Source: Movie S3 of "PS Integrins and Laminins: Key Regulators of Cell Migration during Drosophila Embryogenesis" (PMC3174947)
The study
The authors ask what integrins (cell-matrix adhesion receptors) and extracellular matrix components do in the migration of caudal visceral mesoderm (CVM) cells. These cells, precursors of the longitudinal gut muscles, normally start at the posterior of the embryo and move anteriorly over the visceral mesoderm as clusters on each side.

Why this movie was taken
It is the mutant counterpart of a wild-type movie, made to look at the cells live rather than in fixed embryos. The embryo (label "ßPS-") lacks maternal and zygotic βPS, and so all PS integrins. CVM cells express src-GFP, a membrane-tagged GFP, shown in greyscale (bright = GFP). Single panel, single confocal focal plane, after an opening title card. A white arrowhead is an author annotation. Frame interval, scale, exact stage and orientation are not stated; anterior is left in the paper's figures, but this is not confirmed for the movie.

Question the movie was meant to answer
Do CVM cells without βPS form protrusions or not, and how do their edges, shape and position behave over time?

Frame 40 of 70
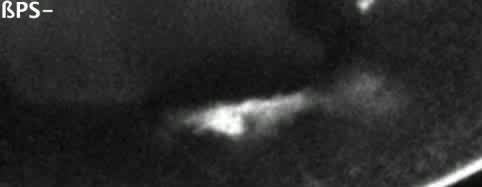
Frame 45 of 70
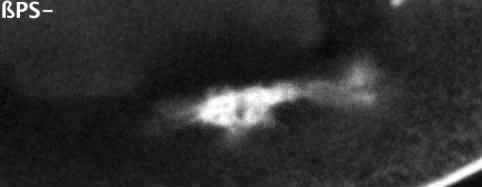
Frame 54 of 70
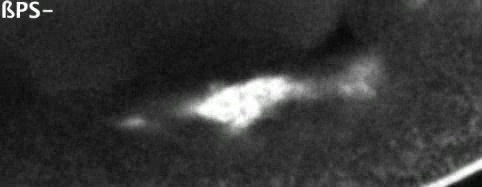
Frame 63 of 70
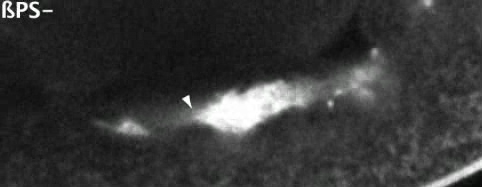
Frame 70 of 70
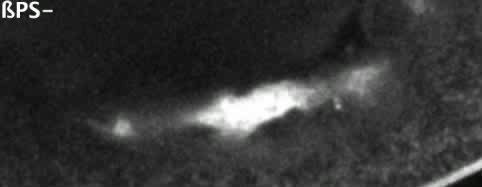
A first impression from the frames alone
The leading cell's body creeps up behind a nearly fixed process tip, as if the tip were gripping without PS integrins. Seen: from about frame 62 the tip of the slim forward process barely changes position, while the bright body moves forward by a few micrometres (assuming usual embryo width), thickens, and draws in its rear point. The tip is faint by frame 70. Established: in mesenchymal migration, an anchored tip with the body pulled up behind it means that traction is being transmitted. Inference: some grip may survive. Drosophila has a second beta subunit, βν, expressed in the midgut and not removed here; cadherin or other receptors are alternatives. The notes treat the leader mainly as showing poor traction, whereas this pattern would mean weak but real non-PS traction in a single cell. Fading or focal drift of the process, or passive transport, could mimic it.

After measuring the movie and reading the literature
Integrin-less lead cell's tip advances, not anchored
In one fly embryo lacking the main integrins, the single foremost gut-muscle precursor inches forward with its front tip moving too, while its rear pulls in faster, so the suspected fixed tip is not seen in the image, though slight catching-up by the body is.

What cannot be tested comes first: the visceral mesoderm is unlabelled and the movie is one focal plane, so grip on the substrate is not measurable. Everything below concerns one leader cell in one mutant movie.

The first reader saw this cell creep up behind a nearly fixed process tip and suggested surviving grip, perhaps through βν. Half of the observation stands. From frame 62 to 70 the body moves forward, rounds up and draws in its rear, by about 14 px at the rear and 12 at the midpoint.

The fixed tip does not stand, in image coordinates. The fitted tip advances 7.5 px, at -0.86±0.13 px per frame against -1.00±0.15 for the body front, and it advances in 9 of 9 analysis settings. When the frame-62 process is pasted into later frames, the same method returns a stationary tip (-0.09, 95% CI -0.28 to 0.10), so it would have found one.

Some measurements favour the reader. The body midpoint closes on the tip by 0.59 px per frame, mainly through rear withdrawal. Process length trends downward in 12 of 12 settings, weakly: -0.15 (CI -0.62 to 0.32) at the half-height level, but -0.52 (CI -1.04 to -0.01) at the strictest. The process also slows at the end. So there is mild catching-up on top of an advance of the whole cell. In the wild-type movie, tip and front also advance together, with slight lengthening.

Nor is the advance proved to be active. Nearby tissue texture moves anteriorly by 1-8 px depending on tile and method, with weak matches, and less beneath the main mass. The cell also brightens threefold after frame 52 as it enters focus. A tip still relative to moving tissue therefore cannot be excluded; I give it under one in ten.

The source paper covers the biological point: mutant cells extend and retract protrusions without efficient movement, yet only 1.8% of branches fail to migrate. Laminin loss is much worse, with 81.7% not migrating, so movement without PS integrins is already implied. Removing βν with βPS, or Dystroglycan with αPS1 or βPS, does not worsen the defect (partly data not shown). In mys mutant hemocytes, residual movement was likewise put down to shape change shifting the cell's midpoint.

Verdict: body advance and rear withdrawal are seen; a fixed tip is not; the cause is untested, and βν is an unlikely one.

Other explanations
(1) Passive carriage by local tissue plus rounding as the sole cause: about 15%. For: tissue near the leader moves 1-8 px depending on tile and method, more than under the main mass at 1-3 px; βPS embryos have a germ band retraction defect. Against: midpoint (about 12 px) and rear (14 px) exceed every tissue estimate.
(2) Tip held on moving tissue with the body drawn up to it, i.e. some non-PS traction: about 10%. For: tip displacement (7.5 px) lies within the tissue range; midpoint closes on tip by 0.59 px/frame; process slows late. Against: at the 0.5 level the process shortens by no more than 0.62 px/frame and possibly not at all; substrate unlabelled; matching closure would also arise from rounding.
(3) Focal change or tilt as the main cause: about 8%. For: the leader's signal rises about threefold (f52 to f66), then falls 10%; tip amplitude drops after f66. Against: steady one-way displacement of every landmark.
(4) Codec or threshold artefact: about 2%. f70 is blocky, but trends for f62-69 agree.

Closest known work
PMC3174947 (opened; nearest, source): same cell and movie; reports protrusions, inefficient movement, residual migration and no enhancement by βν or Dg loss. Different: no tip-versus-body measurement. What is left as new: only that measurement, in one cell, and it goes against a fixed tip.
PMC3744071 (opened): mys mutant pupal hemocytes move at 0.86 against 2.24 µm/min, residual movement attributed to wiggling and shape change shifting the cell midpoint. Same caution; different cell and stage.
PMC5769643 (opened, passages): cadherin/filopodia in testis myotubes; possible alternative adhesion, no integrin loss found in the passages read.
PMC10508689, PMC11165717 (abstracts only): wild-type-type CVM and gut muscle migration, not integrin loss.

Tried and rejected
Fixed-threshold tip detection: replaced by sigmoid fit and relative thresholds, because background rises. Phase correlation of texture: inconsistent, a region jumped 15 px; replaced by NCC with injected-shift control. Not relied on: ahead-of-leader and yolk-side tiles with direct NCC 0.1-0.4, although one of them gave -8.4 px. Summed steps and direct matches disagree (for example -2.4 against -8.3 above the leader), unresolved. Main-mass front after f62 is contaminated by the arrowhead. Wild-type f57 failed. My first draft's 'constant process length' was too strong: narrowed after a check. Mutant/wild-type speed left qualitative, since stage differs (13 against late 12).

